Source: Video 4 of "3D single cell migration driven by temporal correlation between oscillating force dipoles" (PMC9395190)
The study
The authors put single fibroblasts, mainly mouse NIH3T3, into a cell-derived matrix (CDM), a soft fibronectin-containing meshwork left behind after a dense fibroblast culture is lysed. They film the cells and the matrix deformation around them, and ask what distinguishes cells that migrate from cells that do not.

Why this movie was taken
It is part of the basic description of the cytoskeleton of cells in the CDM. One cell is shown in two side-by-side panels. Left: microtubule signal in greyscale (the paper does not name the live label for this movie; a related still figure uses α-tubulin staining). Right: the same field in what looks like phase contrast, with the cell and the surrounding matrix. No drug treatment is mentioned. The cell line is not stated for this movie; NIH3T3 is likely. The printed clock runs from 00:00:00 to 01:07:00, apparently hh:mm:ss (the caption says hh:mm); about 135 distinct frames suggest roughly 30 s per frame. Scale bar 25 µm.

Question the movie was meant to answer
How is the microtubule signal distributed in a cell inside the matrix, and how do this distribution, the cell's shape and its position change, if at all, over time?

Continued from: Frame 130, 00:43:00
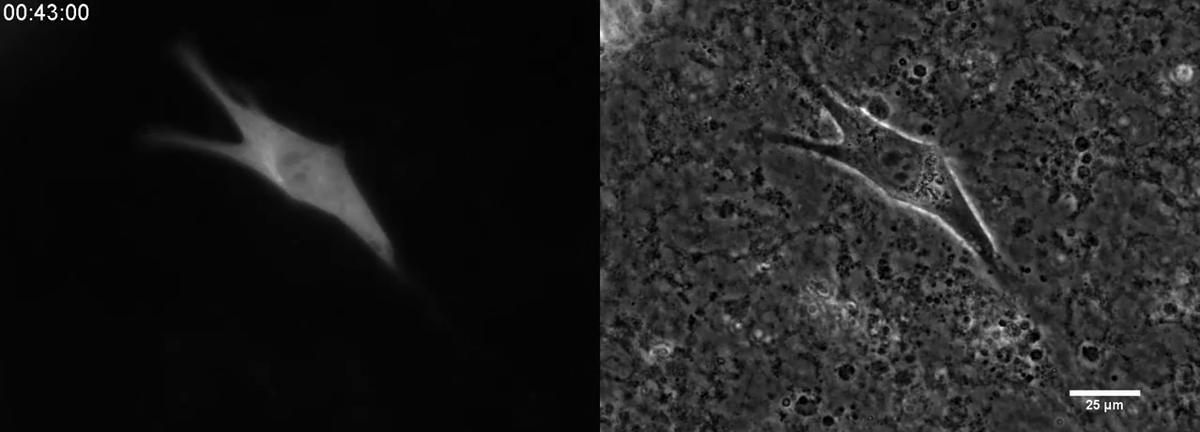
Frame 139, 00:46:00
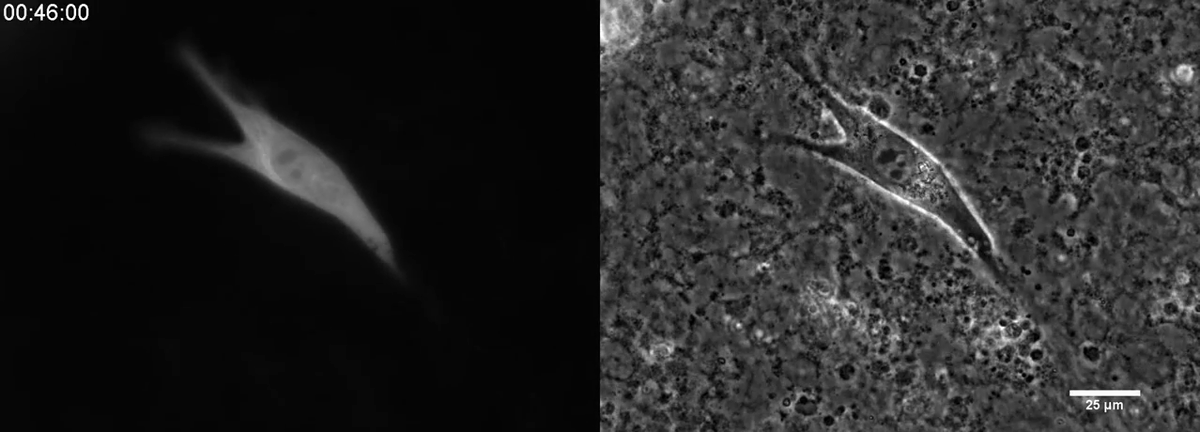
The cell loses its side anchorage and settles into a smoother spindle stretched between its front branches and rear. Within about a minute, the corner behind the nucleus draws in by roughly 3-4 µm. The adjoining taper margin then bows slightly outward, so a two-sided corner becomes one convex arc. A fast collapse followed by little further change suggests a local adhesion let go and cortical tension rounded the edge, although detachment itself is not visible.

The nucleoli stay within 1-2 µm, so the nucleus is pausing. This weakens my 34-minute suggestion that corner release eases the nucleus forward. Granules that reached into the corner are pulled inward, making the organelle zone more compact.

Near the anchored rear, small round bodies stand out in phase, with dark specks at a similar place in the microtubule signal. They are not new: fainter ones have sat in the taper since about 37 minutes, so they are probably vesicles or vacuoles that exclude tubulin, and short-lived surface blebs are less likely. The microtubule signal follows the new outline and still fills the taper, and both leading branches persist without clear extension.

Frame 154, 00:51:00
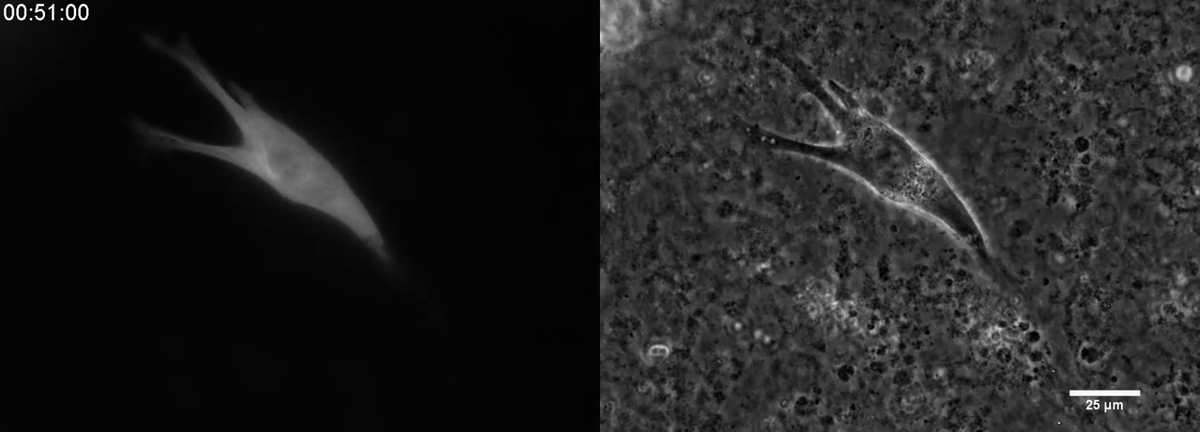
The cell keeps two well-developed front branches, while its nucleus and organelles advance little. Focus shifts abruptly between 47:30 and 48:30, blurring the nucleoli and matrix and sharpening the branch tips. The branches therefore probably lie at a different depth from the nucleus, as expected in a 3D meshwork.

Both tips now resolve into small forks containing microtubule signal, and a slender spike stands out beside the base of one branch. The spike is still clearer in both panels at 51:00, so some growth is likely. The tips reach several micrometres farther, but how much is extension and how much is focus cannot be settled. Because both branches look similarly strong, my 34-minute suggestion that the cell increasingly favours one now looks wrong.

The rear of the cell body draws in by perhaps 2-4 µm, and the margin beside the organelle zone regains a slight kink, possibly where an adhesion resists cortical tension. The shift in focus contributes to both, and the faint tail remains. The round rear bodies become indistinct, so their identity stays open.

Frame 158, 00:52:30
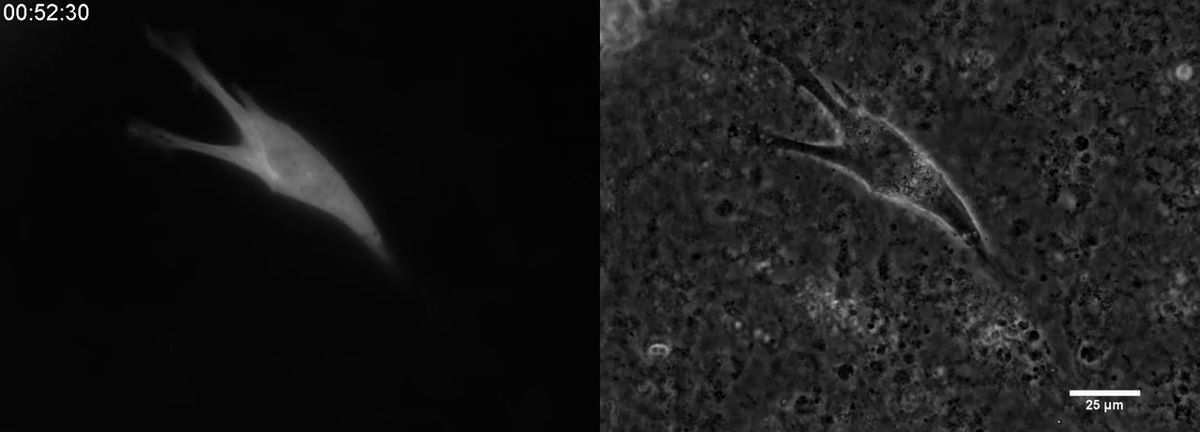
The cell holds position with both ends anchored, while the margin beside its organelle zone sharpens into a small corner. The slight kink seen earlier becomes a distinct notch between 51:30 and 52:00, a few micrometres farther forward, and persists. A local adhesion probably resists cortical tension there, leaving the edge concave ahead of it. A focal change at the same time, which also brings out the outer branch and makes the nucleus less distinct, may exaggerate both the sharpness and the shift.

The microtubule band along the front flank of the nucleus now runs as a clearer line from the branch fork toward this corner. These may be filaments bundled along the cortex, but the signal cannot show whether they target the adhesion.

Granules barely advance, and the branches show no extension separable from focus. The small round bodies near the rear are distinct again, so they probably persisted; short-lived blebs become less likely than vesicles. The tail remains traceable behind them.

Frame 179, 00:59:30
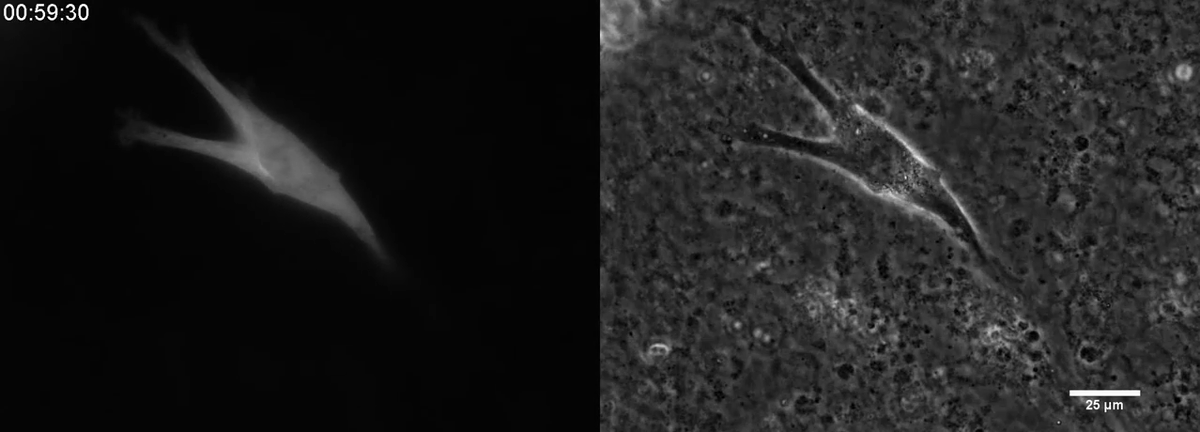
The cell draws its organelles and nucleus farther forward and pinches its taper in behind them, while both ends remain anchored. The granular zone advances roughly 5 µm until it lies level with the inner corner, which barely moves. The nucleoli are blurred, but their shadows in the microtubule signal shift about 3 µm the same way, so the nucleus probably advances too, a little less than the organelles.

On the opposite margin, still smooth at 57:00, a kink appears by 58:00 and sharpens into a small point by 59:30. The edge behind it caves in by 2-3 µm. Rear cortical contraction pulling against a local adhesion would explain both the point and the concavity; a small new protrusion there is also possible. The rear tip holds its place, so this is narrowing rather than tail release.

At the front, the slender spike beside one branch shortens and nearly disappears, another brief probe. The inner branch broadens in phase and its forked tip reaches perhaps 3 µm farther, and the outer branch gains a similar amount, although focus contributes. Microtubule signal fills both branches, the new point and the taper, following the changed outline.

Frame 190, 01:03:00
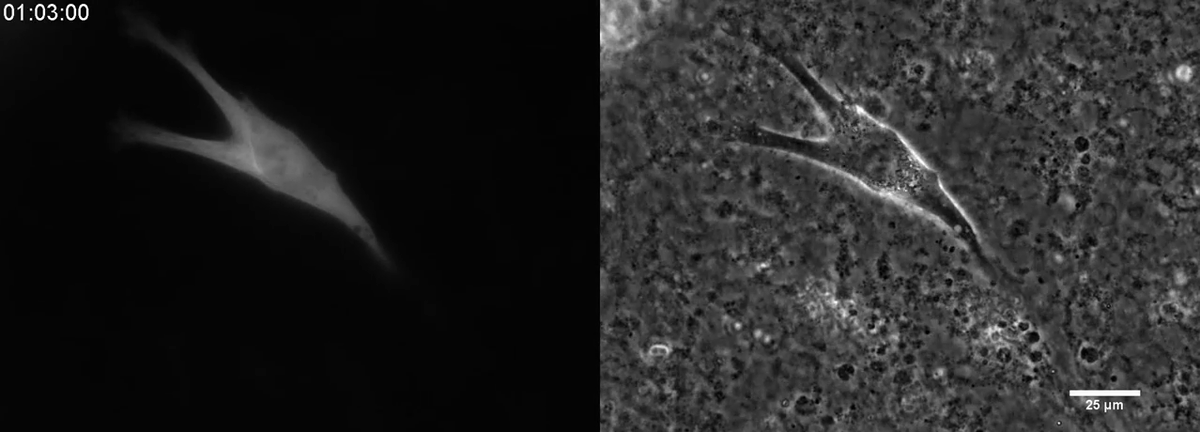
The cell pauses again, holding both ends while its rear margin resolves to a single corner. The inner kink beside the organelle zone flattens into a smooth convex arc by about 01:01:30, so whatever adhesion resisted tension there has probably yielded. The opposite point stays within about a micrometre of its place and remains concave behind, which favours a lasting local anchorage over a brief new protrusion.

The granules shift among themselves but make no clear net advance, and the nucleus, faintly visible again, barely moves. Organelle gathering has therefore stalled along with the nucleus.

A small rounded bump appears at the base of the outer branch around 01:00:30 and then shrinks, probably another short-lived probe or bleb. The branch tips blur with focus, so retraction cannot be inferred. Microtubule signal still fills the branches and taper, and the line along the nucleus's front flank persists. The round rear bodies remain, again with dark specks in the tubulin signal, which continues to favour vesicles over short-lived blebs.

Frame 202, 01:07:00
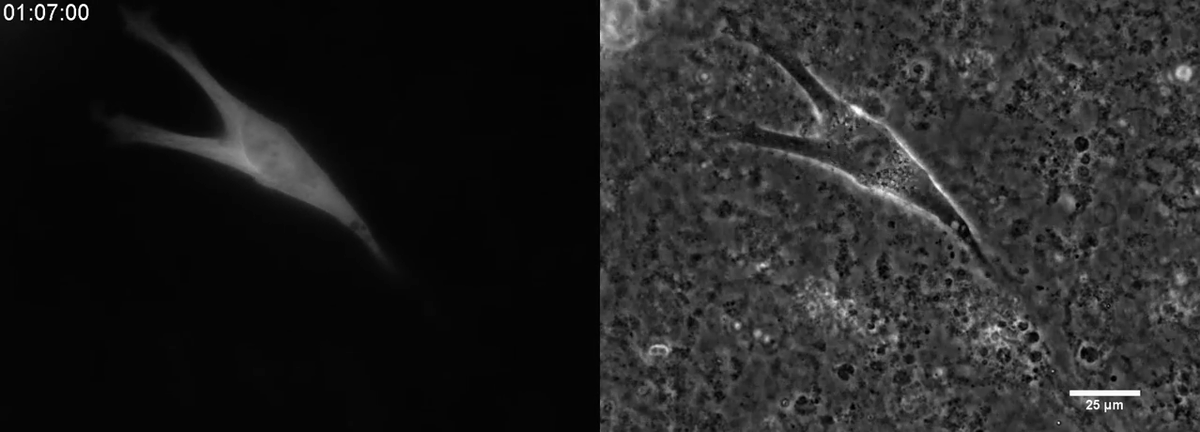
The cell loses its last rear corner and then moves its nucleus and organelles forward again, while the rear stays anchored. The point opposite the organelle zone is still sharp at 01:03:30 but gone by 01:04:30, leaving an almost straight margin. Such a quick collapse suggests that a local adhesion yielded to cortical tension, so my last reading of a lasting anchorage there was wrong.

The rear edge of the granular zone then draws forward by roughly 3-5 µm, and the nucleus probably advances about 3 µm toward the fork. The microtubule line on its front flank shifts with it and now curves around it, which fits filaments pressed ahead of the nucleus, although sharper focus helps reveal this. Microtubule signal still fills both branches and the taper.

The branch tips appear and fade with focus, so extension remains uncertain. The round rear bodies persist. The movie ends with the cell's contents well forward but neither the tail released nor one branch chosen.

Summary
The fibroblast migrates toward its branched end. It extends processes, probably by actin growth, moves its nucleus and organelles into the space behind them, and draws in its rear more slowly. The nucleus travels roughly 60 µm against nearly stationary matrix particles. It covers about 25 µm by 17:00 and then goes in runs and pauses: nearly still at 24:00–30:00 and 43:00–52:00, moving again at 31:00–39:00, from about 53:00 to 59:30 and after 01:04:30. Between 20:00 and 31:00 it also rotates by about 250° in one direction, mostly while its advance is stalled. Organelles follow, partly independently.

The whole movie shows more front extension and rear retraction than the step-by-step intervals suggest. The leading tips end 50 µm or more ahead of their starting positions, beyond what focus is likely to explain, and the rear of the body has drawn in by roughly 25–35 µm. Only a faint tail still seems anchored. Early fingers give way to two main branches by 27:00, neither chosen by 01:07:00. Side corners collapse at 34:00, 43:00–44:00 and 01:04:30, probably as adhesions yield to cortical tension.

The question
The movie answers this partly. Microtubule signal fills the body, surrounds the darker nucleus and enters the front processes, where it is weaker (00:00:00). It stays continuous as the cell changes shape: it occupies both growing branches (27:00, 51:00), fills the lengthening cytoplasm behind the nucleus (17:00) and ends in a narrow taper (01:07:00). The cell changes from a single shaft with several fingers to a forked spindle, and its body moves forward. Distribution, shape and position therefore change together. The overall pattern is clear, but filament number, polarity and dynamics are not resolved, thickness and focus affect brightness, and nothing shows whether microtubules drive the movement.

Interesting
1. The nucleus rotates by about two-thirds of a turn (20:00–31:00) while its advance slows, then advances again without turning. The nucleoli show the same turn in both panels, so I am confident of the motion, not its cause. Dynein is reported to drive nuclear rotation in motile fibroblasts (work cited in PMC3972233); actomyosin flow or resistance in the narrow shaft could also contribute. Nuclear and myosin markers, with dynein inhibition, blebbistatin or LINC-complex disruption, would test it.

2. A bright microtubule focus behind the nucleus (17:00, clearer at 43:00) may be a rearward centrosome. In cells confined to narrow fibre-like tracks the Golgi, usually near the centrosome, lies behind the nucleus (PMC7500656). Confidence is low to moderate; live centrin or pericentrin imaging would settle it, and centrosome ablation would test whether it matters.

3. The cell advances with two persistent front branches (27:00–01:07:00), so net migration does not seem to require choosing one. The branches may follow separate fibres, with microtubules stabilising both. The persistence is clear; the explanation is a guess. Imaging labelled fibronectin in 3D, then cutting one branch or locally depolymerising its microtubules, would test whether the branches compete or cooperate.

